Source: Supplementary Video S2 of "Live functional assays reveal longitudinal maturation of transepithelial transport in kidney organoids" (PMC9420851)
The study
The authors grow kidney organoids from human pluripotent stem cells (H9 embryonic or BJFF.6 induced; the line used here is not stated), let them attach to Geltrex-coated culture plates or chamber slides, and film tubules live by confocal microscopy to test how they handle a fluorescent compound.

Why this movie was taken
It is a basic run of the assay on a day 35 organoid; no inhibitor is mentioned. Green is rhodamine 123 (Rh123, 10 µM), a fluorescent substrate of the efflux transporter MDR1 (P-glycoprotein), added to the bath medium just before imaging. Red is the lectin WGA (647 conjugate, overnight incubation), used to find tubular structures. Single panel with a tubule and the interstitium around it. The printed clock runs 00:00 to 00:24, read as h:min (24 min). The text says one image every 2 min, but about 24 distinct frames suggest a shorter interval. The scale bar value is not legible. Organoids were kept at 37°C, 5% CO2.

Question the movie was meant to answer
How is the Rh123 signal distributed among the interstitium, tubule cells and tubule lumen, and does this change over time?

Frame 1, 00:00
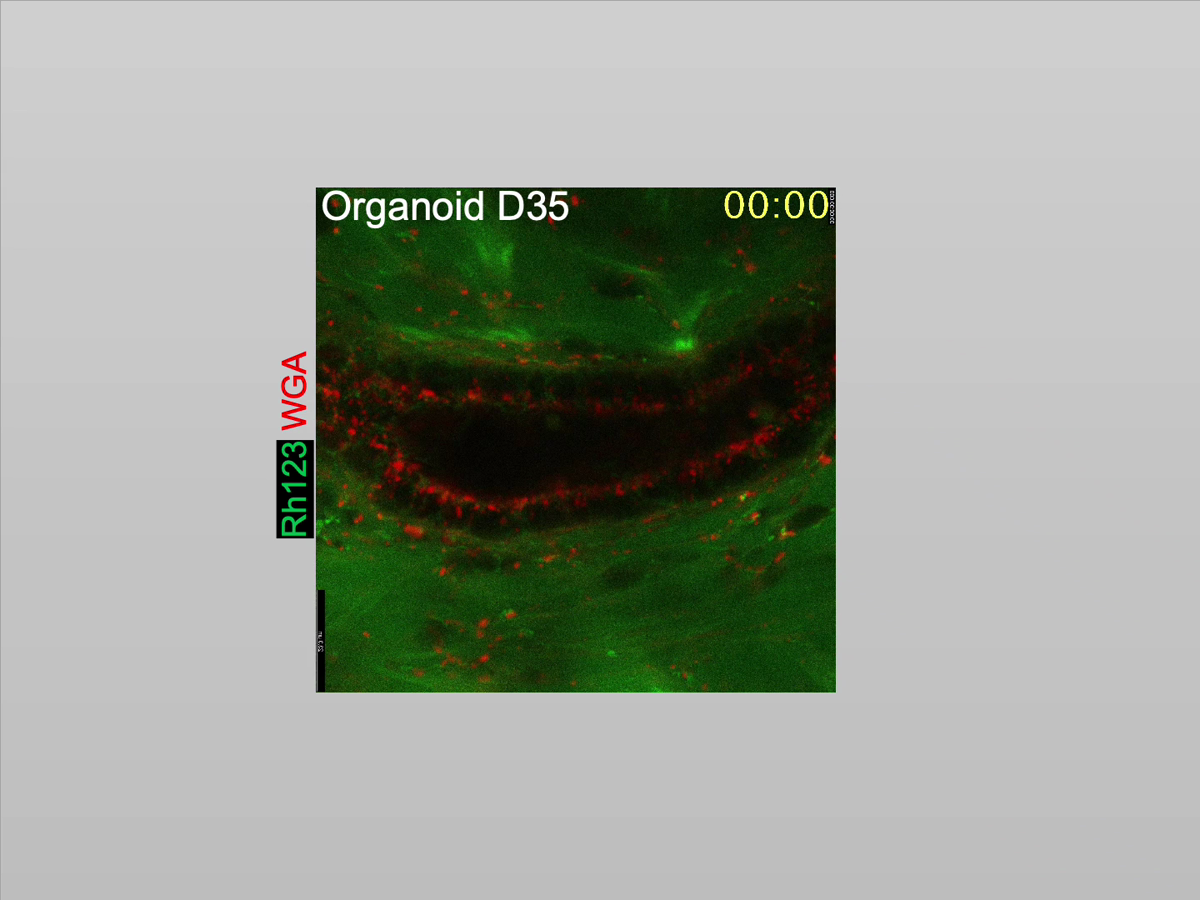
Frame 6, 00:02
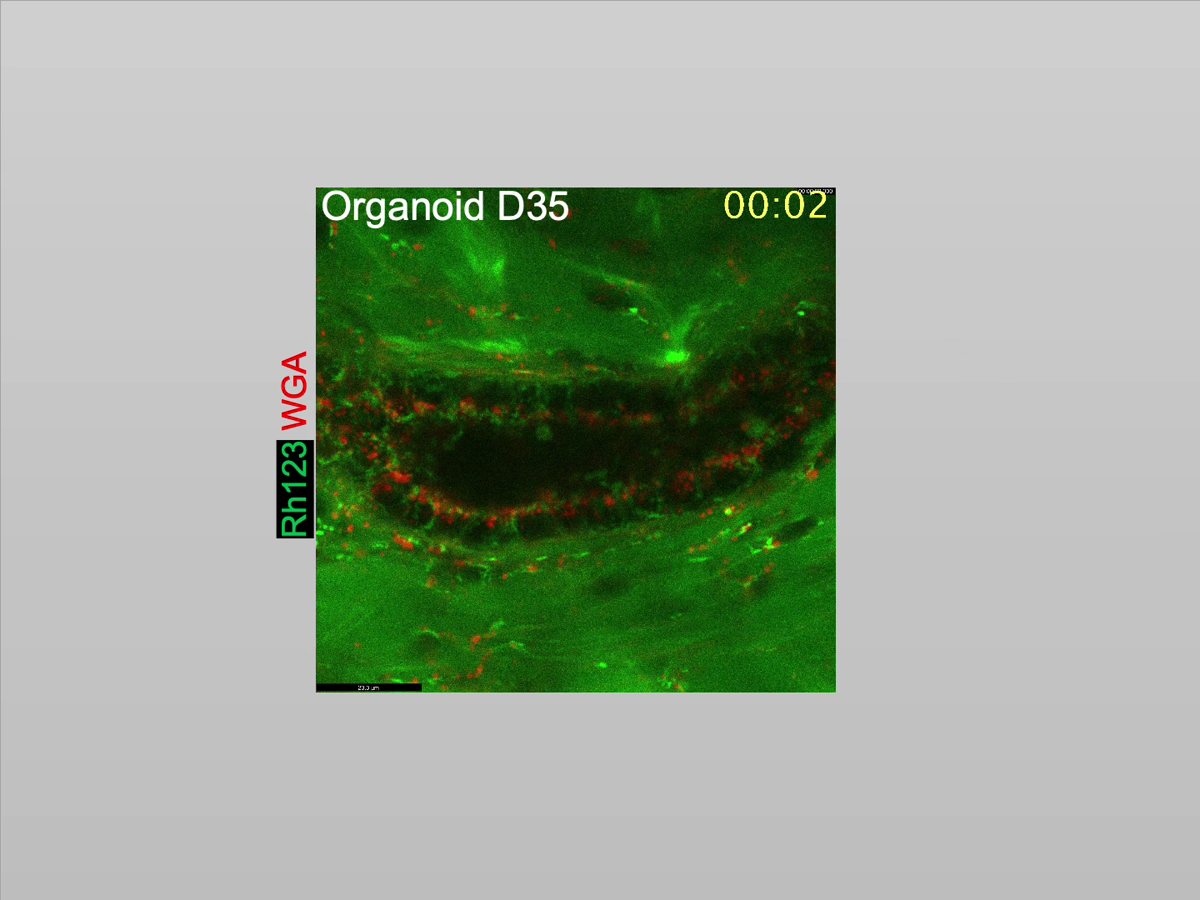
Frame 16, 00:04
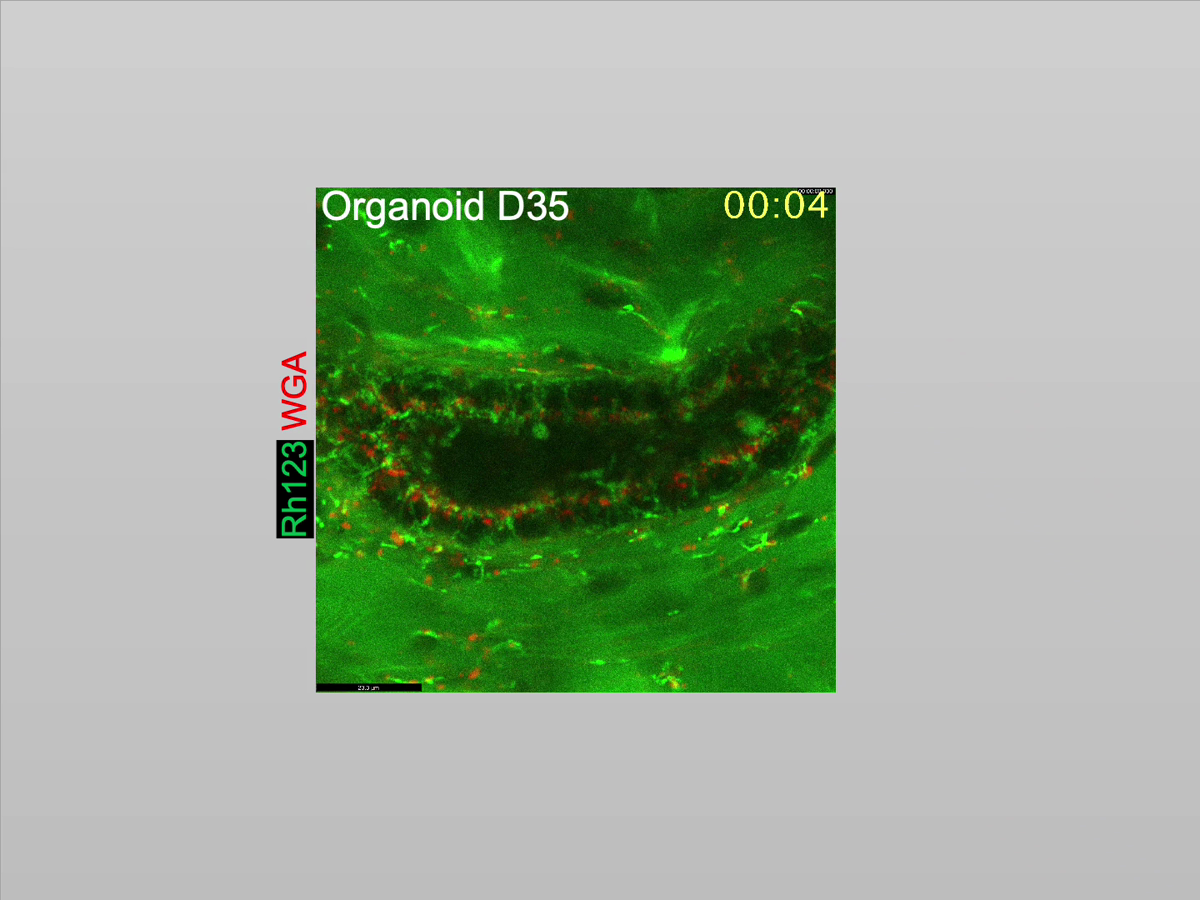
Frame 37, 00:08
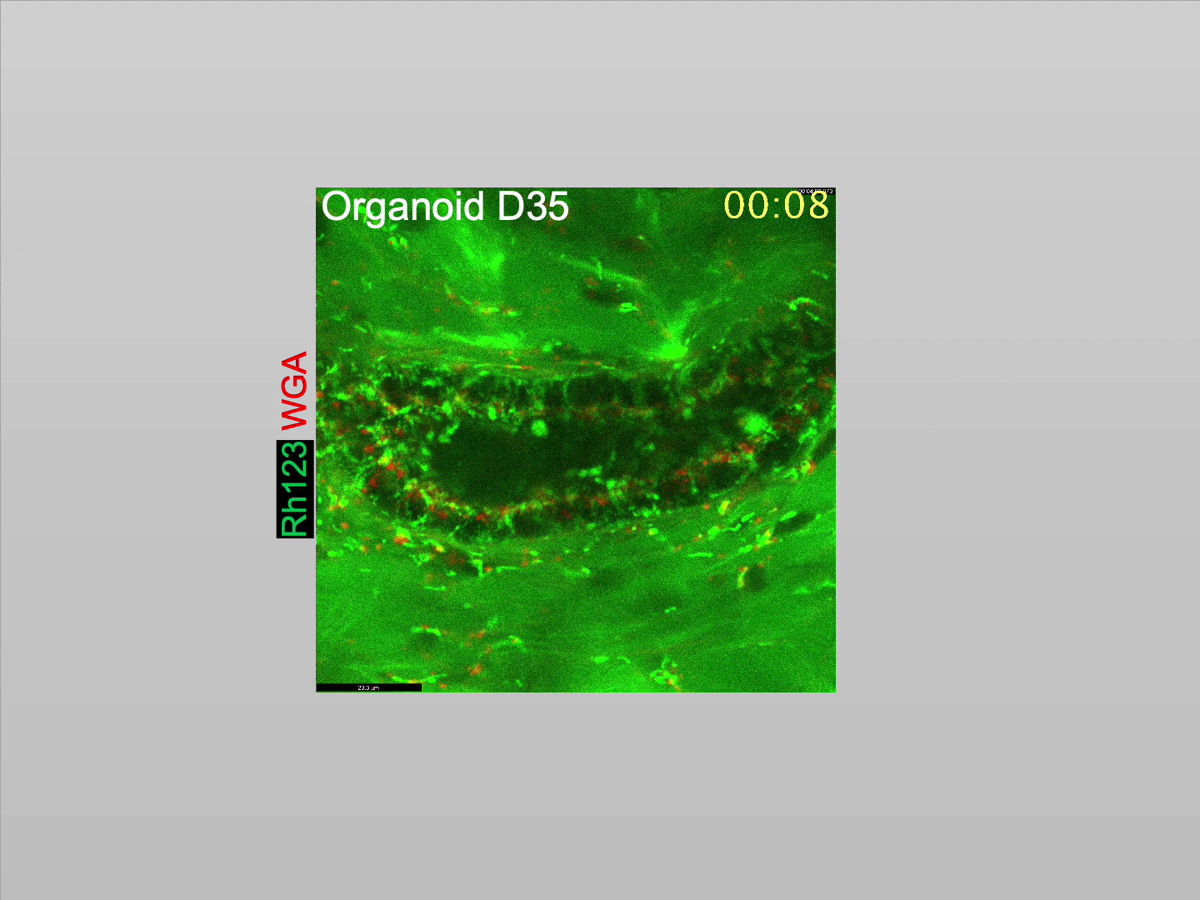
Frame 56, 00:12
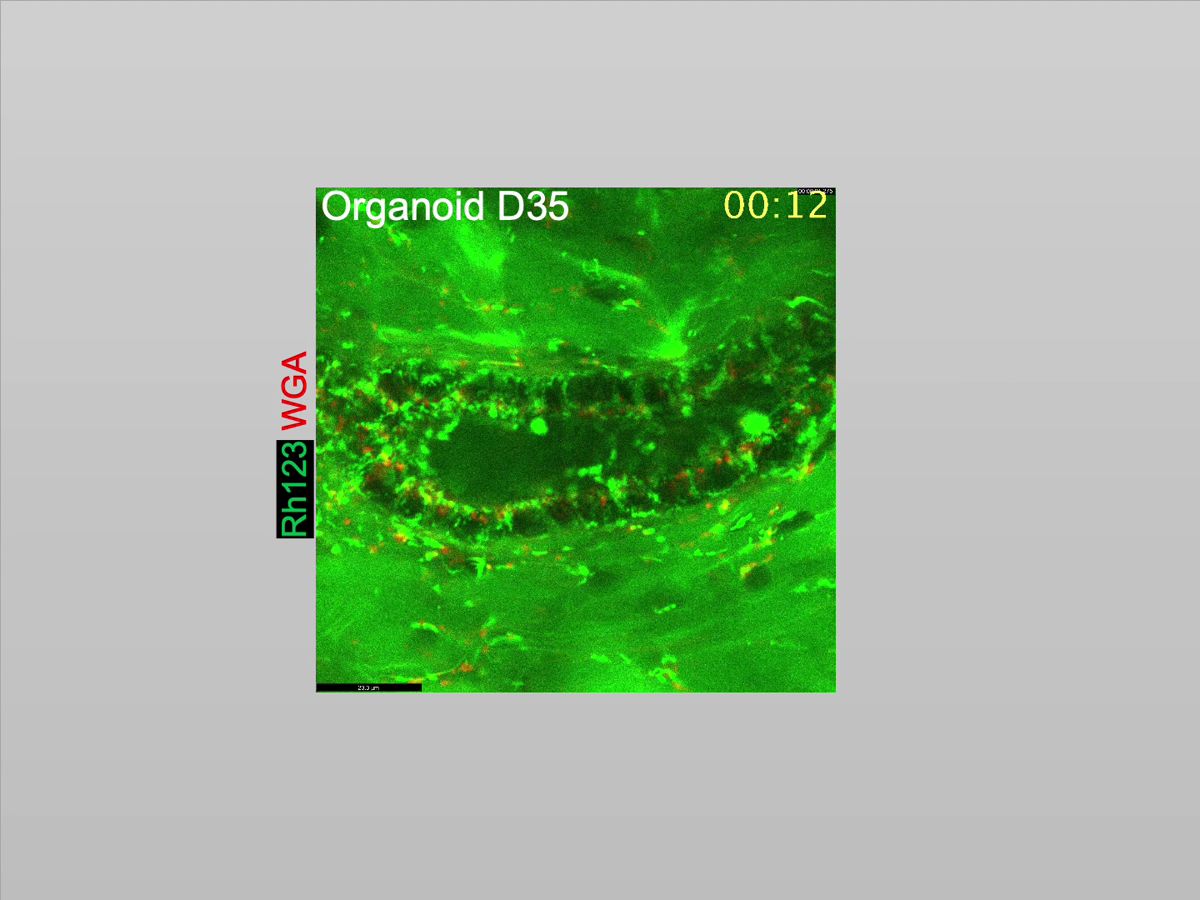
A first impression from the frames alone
The lumen keeps filling with Rh123 at a nearly constant rate while the interstitial supply levels off. Seen: the luminal fluid starts almost dark and brightens steadily to 00:24, when it is close to the dimmer interstitium. The interstitium gains most of its signal in the first minutes. There is no luminal plateau. Known: MDR1 exports Rh123 apically, and a leak driven only by the interstitium-to-lumen difference should slow as that difference closes. Inference: the lumen may be fed by dye already loaded in the cells, for example by saturated apical export, so its rate would follow the cell pool and not the bath. Growing glow from the saturated apical stores could produce some of the linearity.

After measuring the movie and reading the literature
Dye fills one organoid tubule at steady pace
In one lab-grown kidney tubule the dark centre brightens with dye at a nearly steady pace while the tissue around it levels off, but the shape of that rise cannot tell whether the dye is pumped out of the cells or leaks in.

Rhodamine 123 is added outside a day 35 kidney organoid and followed into one tubule. The first reader saw the lumen brighten steadily while the interstitium levelled off, and proposed that dye loaded in the cells feeds it, perhaps by saturated export.

What cannot be tested comes first. There are no raw intensities, no impermeant tracer, no inhibitor on the same tubule and no washout, so the cause stays open.

The observation is real for this one tubule. Thirteen images two minutes apart show the open lumen rising from 7 to 176 without clipping, with R2 of 0.998 to 0.9997. Of 43 lumen patches, 31 hold their slope, 11 accelerate and one slows; by the same test 263 of 264 interstitium patches slow. Nuclei wedged among bright mitochondria reach only 80, so the lumen is not haze alone.

The line is not pure. A right-hand region slows, and a gradient that free dye could not sustain (inference) appears late. Removing half of the nuclear curve makes the filling accelerate. Display gamma could change the ranking of models.

The interpretation cannot be decided. Leak towards the displayed interstitium fits poorly (rms 10.5 against 2.2), but that signal is probably mostly dye inside stromal cells. With the source level left free, leak fits the core better than a constant rate (1.25, one more parameter). Export proportional to the cell pool fails alone (7.0) and recovers with a haze term (2.0). Saturated export would not follow the cell pool, so the proposal is internally split.

The other movies help less than they first seem to. The MDR1-inhibited round lumen also rises, but ends near 63, no brighter than dark parts of its own wall (73-85), and its curve accelerates and is fitted better by leak than by a line. I therefore withdraw the claim that linear filling persists under the inhibitor. The contrast with this tubule (lumen about 2.2 times its nuclei) agrees with MDR1-dependent filling, one tubule each. OCT2i, day 21 and control-vesicle regions rise without a plateau, untested for haze; at day 49 two of three regions slow.

The paper reports the order interstitium, cytoplasm, lumen and plots only 0 and 20 min. A linear static Rh123 curve across a proximal tubule cell barrier is already published (PMC10376999).

What remains is a minute-scale filling curve for one closed lumen: real, expected, and unable by its shape to separate pump from leak.

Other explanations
1. Saturated export from loaded cells (the reader's idea). FOR: near-constant rate while the wall signal grows 19 to 163; a rate proportional to the cell pool fits badly alone (rms 7.0 vs 2.0 constant). AGAINST: adding a haze term rescues the pool-proportional model (rms 2.0), and a rate following the interstitium plus haze fits better still (1.25), all a check. So saturation is not shown. Saturated export would also not follow the cell pool, so the reader's two statements conflict. About 0.3.
2. Leak. Leak towards displayed interstitium is disfavoured (rms 10.5 vs 2.2 core, 4.2 vs 0.8 mid; line wins in 41 of 43 patches). But displayed interstitium is largely dye-loaded stromal cells (inference), not free bath dye; with a free source level (3.4 times displayed) leak fits the core best (1.25). Not excluded; about 0.2 as main route.
3. Haze alone. AGAINST: nuclei reach only 80 and slow; lumen 22-30 px from saturated pixels reaches 159. FOR a contribution: late gradient, and in the MDR1i tubule dark wall areas also rise without a plateau, so haze can produce near-linear curves. About 0.1 alone, 0.7 as contributor.
4. Display mapping. A 2.2 decoding makes the lumen accelerate; 1/2.2 makes it slow and leak fits best. About 0.15 that it creates the straight line.

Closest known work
PMC10376999 (opened, passages) is nearest outside the source: static Rh123 transport across an artificial proximal tubule barrier gave a linear concentration-time curve, and curves with and without MDR1 inhibition were line-fitted. Same: linear appearance of Rh123 on the luminal side. Differs: cell line on an insert, 48 h, no closed organoid lumen.
PMC9420851 (source, opened): same movie and filling order, endpoints only.
PMC13657221 (opened, passages): jejunal enteroids, 10 uM Rho123 in the lumen, reduced by elacridar; 1-h loading, no linear filling rate in the passages read.
PMC3314654 (opened, passages): Rh123 fluorescence departs from linearity above 5 uM in water; active and passive uptake. A caution for reading intensity as amount.
PMC6782089 (opened, passages): locust tubules, rhodamine B, secretion rises with time with and without verapamil.
Left as new: only the minute-scale filling curve of one closed organoid lumen.

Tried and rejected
WITHDRAWN after checking: my claim that a straight luminal rise persists with MDR1 blocked. The MDR1i round lumen (final about 63) is no brighter than dark wall blobs there (73-85), so filling is not shown; it also accelerates (1.9 to 2.9-3.0/min), and leak fits it better than a line (1.06 vs 2.29 and 2.70 vs 3.87; 1.45 vs 2.72). The dark sphere (3 to 32) is not a proven lumen. Also withdrawn: 'd49 decelerates' as a panel result; that box lay near the tubule edge. Re-placed boxes give slopes 5.4 to 3.7, 7.1 to 4.7 and 2.6 to 3.3/min.
Also against a simple story: one OCT2i region is fitted about equally by line and leak (1.34 vs 1.47); control vesicle region is linear (R2 0.996) but has cell-surface texture.
Rejected: repeated frames, clipping in the lumen core, drift out of the region, haze as the whole signal, leak against displayed interstitium under linear display.

